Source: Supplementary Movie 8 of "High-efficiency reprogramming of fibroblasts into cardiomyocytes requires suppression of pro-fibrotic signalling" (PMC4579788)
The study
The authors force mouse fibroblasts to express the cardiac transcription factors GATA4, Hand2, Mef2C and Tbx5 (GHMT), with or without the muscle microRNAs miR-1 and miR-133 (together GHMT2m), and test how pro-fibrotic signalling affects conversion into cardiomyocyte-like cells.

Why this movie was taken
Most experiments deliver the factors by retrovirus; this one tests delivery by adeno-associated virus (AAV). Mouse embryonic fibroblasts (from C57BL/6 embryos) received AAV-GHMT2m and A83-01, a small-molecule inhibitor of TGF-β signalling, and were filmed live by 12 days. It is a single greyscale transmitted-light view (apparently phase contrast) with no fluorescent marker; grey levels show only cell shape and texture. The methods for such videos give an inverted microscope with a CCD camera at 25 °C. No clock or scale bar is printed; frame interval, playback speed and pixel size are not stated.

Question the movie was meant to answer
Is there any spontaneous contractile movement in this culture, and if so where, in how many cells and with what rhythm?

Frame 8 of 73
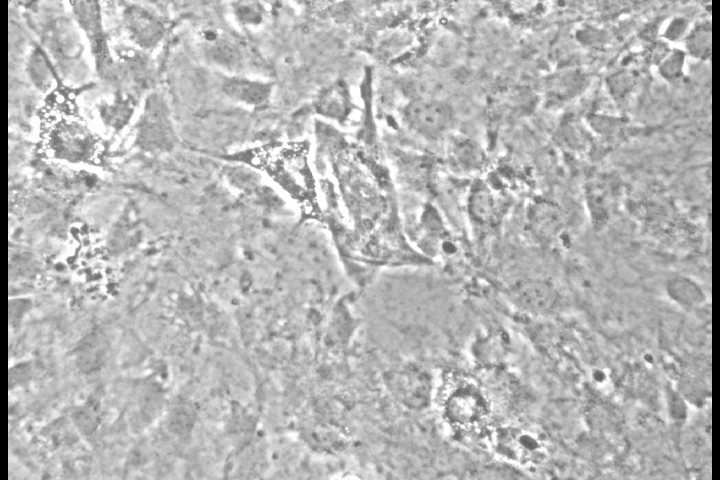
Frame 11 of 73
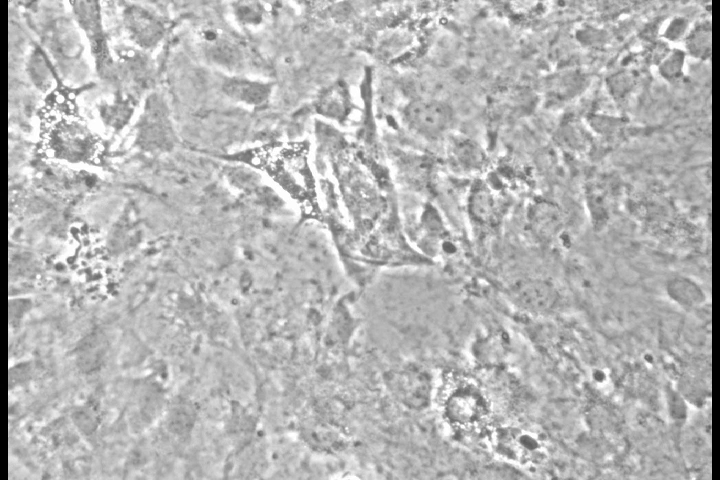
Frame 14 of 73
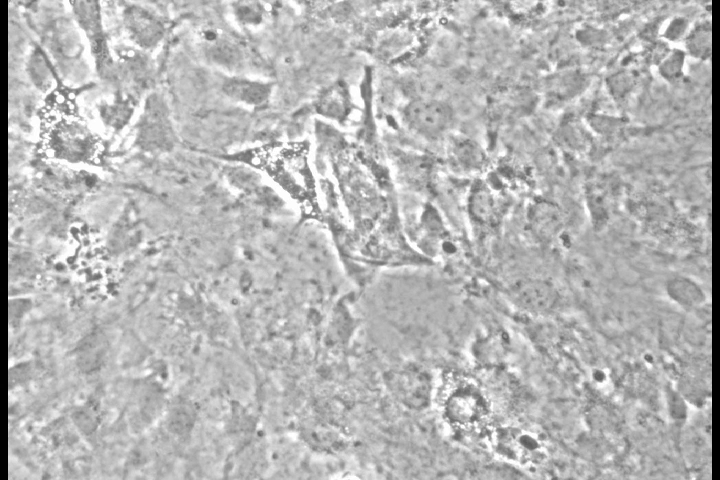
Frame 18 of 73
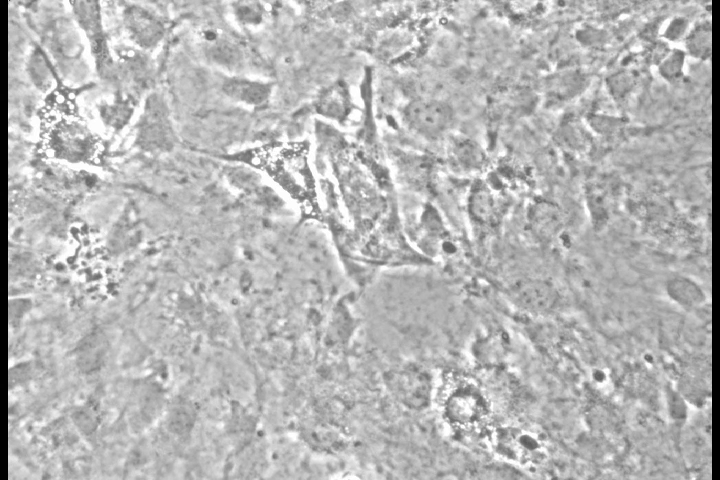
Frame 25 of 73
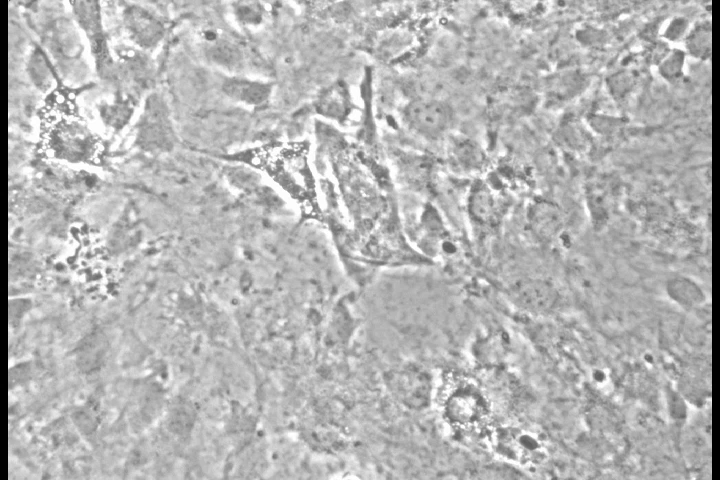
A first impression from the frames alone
Contraction travels through a single cell instead of shortening it all at once. Seen: in six sequences the process side peaks first (about frames 8, 17, 26-27, 37, 47-48, 63) and the lower half follows (about 10, 20, 30, 42-43, 50, 66), so the nucleus rocks between two zones that pull in turn. Established: an action potential normally activates a heart cell almost at once, whereas store-to-store calcium release spreads slowly. Inference: this reprogrammed cell may be driven by an internal calcium wave, so visible beating need not mean mature electrical excitability. A fixed lag between unevenly assembled myofibrils is the main alternative, but the varying delay and the one reversed beat count against it.

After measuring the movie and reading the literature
One reprogrammed cell contracts half by half
In one beating cell made from a fibroblast, the two halves tighten one after the other instead of together, with a delay that varies from beat to beat and an order that reversed in one beat of seven; the cause was not tested.

What could not be tested comes first: there is no calcium, voltage, blocker or membrane stain for this cell, and no frame rate or scale. The cause of the pattern, and strictly the identity of the object as one cell, are untested.

What is seen is clear, in one cell. The region between nucleus and upper process tightens, drawing the nucleus up and the top edge down; later the region between nucleus and taut lower edge tightens, drawing the nucleus down and the bottom edge up. Six of seven pairs run in this order, peaks 2.4-5.8 frames apart and onsets 2.5-5.7 apart; one pair runs in reverse. The nucleus swings 0.24-0.41 px each way against 0.02 px background. The observed sequence is confirmed.

The word 'travels' is not. Within the upper zone the shortening moves towards the process, away from the lower zone, and the region between hardly shortens. Two sites firing in turn fit at least as well as one passing wave.

Recoil is unlikely, since the bottom edge moves past rest only in the second phase. A fixed mechanical delay cannot vary two-fold at onset and reverse. Two loosely coupled, overlapping cells remain a serious rival, although by eye there is one nucleus and both zones pull on it.

The other movies give mixed support. Movies 1 and 2 show out-of-step motion in one patch each, but end-to-end correlations are weak (best r 0.22 and 0.25), and in Movie 2 motion runs inward from both ends instead of crossing the cell. In Movie 5 two patches move as one (r 0.91 at lag 0), though a coarser frame rate could hide a lag. Movie 6 is multicellular. In the calcium movie one patch is in step on two of its first five beats and led from the right by one or two 0.47 s frames on three, and it may be several cells. All are retroviral cultures, so none repeats the AAV condition.

The first reader's calcium-wave reading is therefore only partly supported: variable, reversible sequence argues for separate activation inside the cell, but store release is inference. Related retroviral cells fire action potentials and slow under nifedipine, so lack of electrical excitability is not shown.

The paper's text, Fig. 6 and Supplementary Fig. 8 do not describe this. The nearest opened paper, PMC5059139, shows calcium oscillations spreading within single embryonic cardiac cells before they beat. What remains new is sequential shortening of two parts of a beating reprogrammed cell. Fast calcium and voltage imaging with a membrane stain, then ryanodine-receptor and L-type blockers, would decide.

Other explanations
1) Two overlapping or touching cells, weakly coupled, each with its own beat (about 27%). For: 1:1 count with varying lag and a reversal; no stain. Against: by eye only one nucleus and no border, and both zones pull on that nucleus. Not excluded.
2) One electrical trigger with unevenly assembled or slow-responding halves (about 12%). Against a fixed delay: onset lag varies 2.5-5.7 frames and reverses. A calcium-release latency that changes from beat to beat after one trigger is not excluded.
3) Recoil of a single contraction (about 3%). Against: bottom edge is drawn in past rest only in the second phase.
4) Drift, focus, compression or playback artefact (about 3%). Key frames at 25, 49 and 73 give grain jumps that the contractions do not follow; background still; a codec delay cannot reverse. Movie 5 patches give end-to-end r 0.91 at lag 0, but its frame rate is unknown, so it shows only that the method does not create lags, not that those cells have none.

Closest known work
Nearest opened: PMC5059139 (passages): calcium oscillations propagate within individual cells of the mouse cardiac crescent before beating; slow oscillations in isolated ES-derived cells. Same: slow, within-cell activity in immature cardiac cells. Differs: calcium without contraction, not reprogrammed cells. Left as new: sequential shortening of two parts of one beating reprogrammed cell, with variable lag and one reversal.
PMC9842683 (abstract only): permeabilised rat heart cells, calcium waves with asynchronous contractions, 117.8 um/s; dying adult cells.
PMC2671137 (opened by passages): hESC heart cells have locally controlled release; its introduction names store-driven transients in murine embryonic and ES-derived cells as a rival model.
PMC3069979 (opened by passages): hiPSC heart cells, cell-wide transients in all 96 cells, the contrary case.
PMC3935923 (opened by passages): beating iCMs from MEFs; groups beating synchronously; no within-cell spread in the passages found.
PMC5223186 (opened by passages): calcium transients without contraction.

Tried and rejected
Kymograph in a check had an indexing error; redone in a check. Correlating the two strains was rejected, since they share the nucleus position. End-third motion correlations are weak where lags are claimed: main cell best r 0.37 at +3 frames; Movie 2 best 0.25 at -2; Movie 1 best 0.22 at +3. Principal-component ratio PC2/PC1 does not separate cases: main 0.31; Movie 5 0.11 and 0.06; Movie 6 0.61 and 0.28; Movie 2 0.50, 0.29, 0.31. In Movie 2 no front crosses the whole cell: by bin timing, motion starts at both ends and runs inward in the three sequences, the ends differing in order (upper first, lower first, upper first); motion energy also mixes contraction with relaxation. In my first version I said fronts crossed this cell in differing directions; that is withdrawn. Movie 1 fronts were judged by eye along one chosen axis. Lag growth over beats 1-4 then reset: too few beats. A83-01 contrast: confounded. Re-entry: not testable.

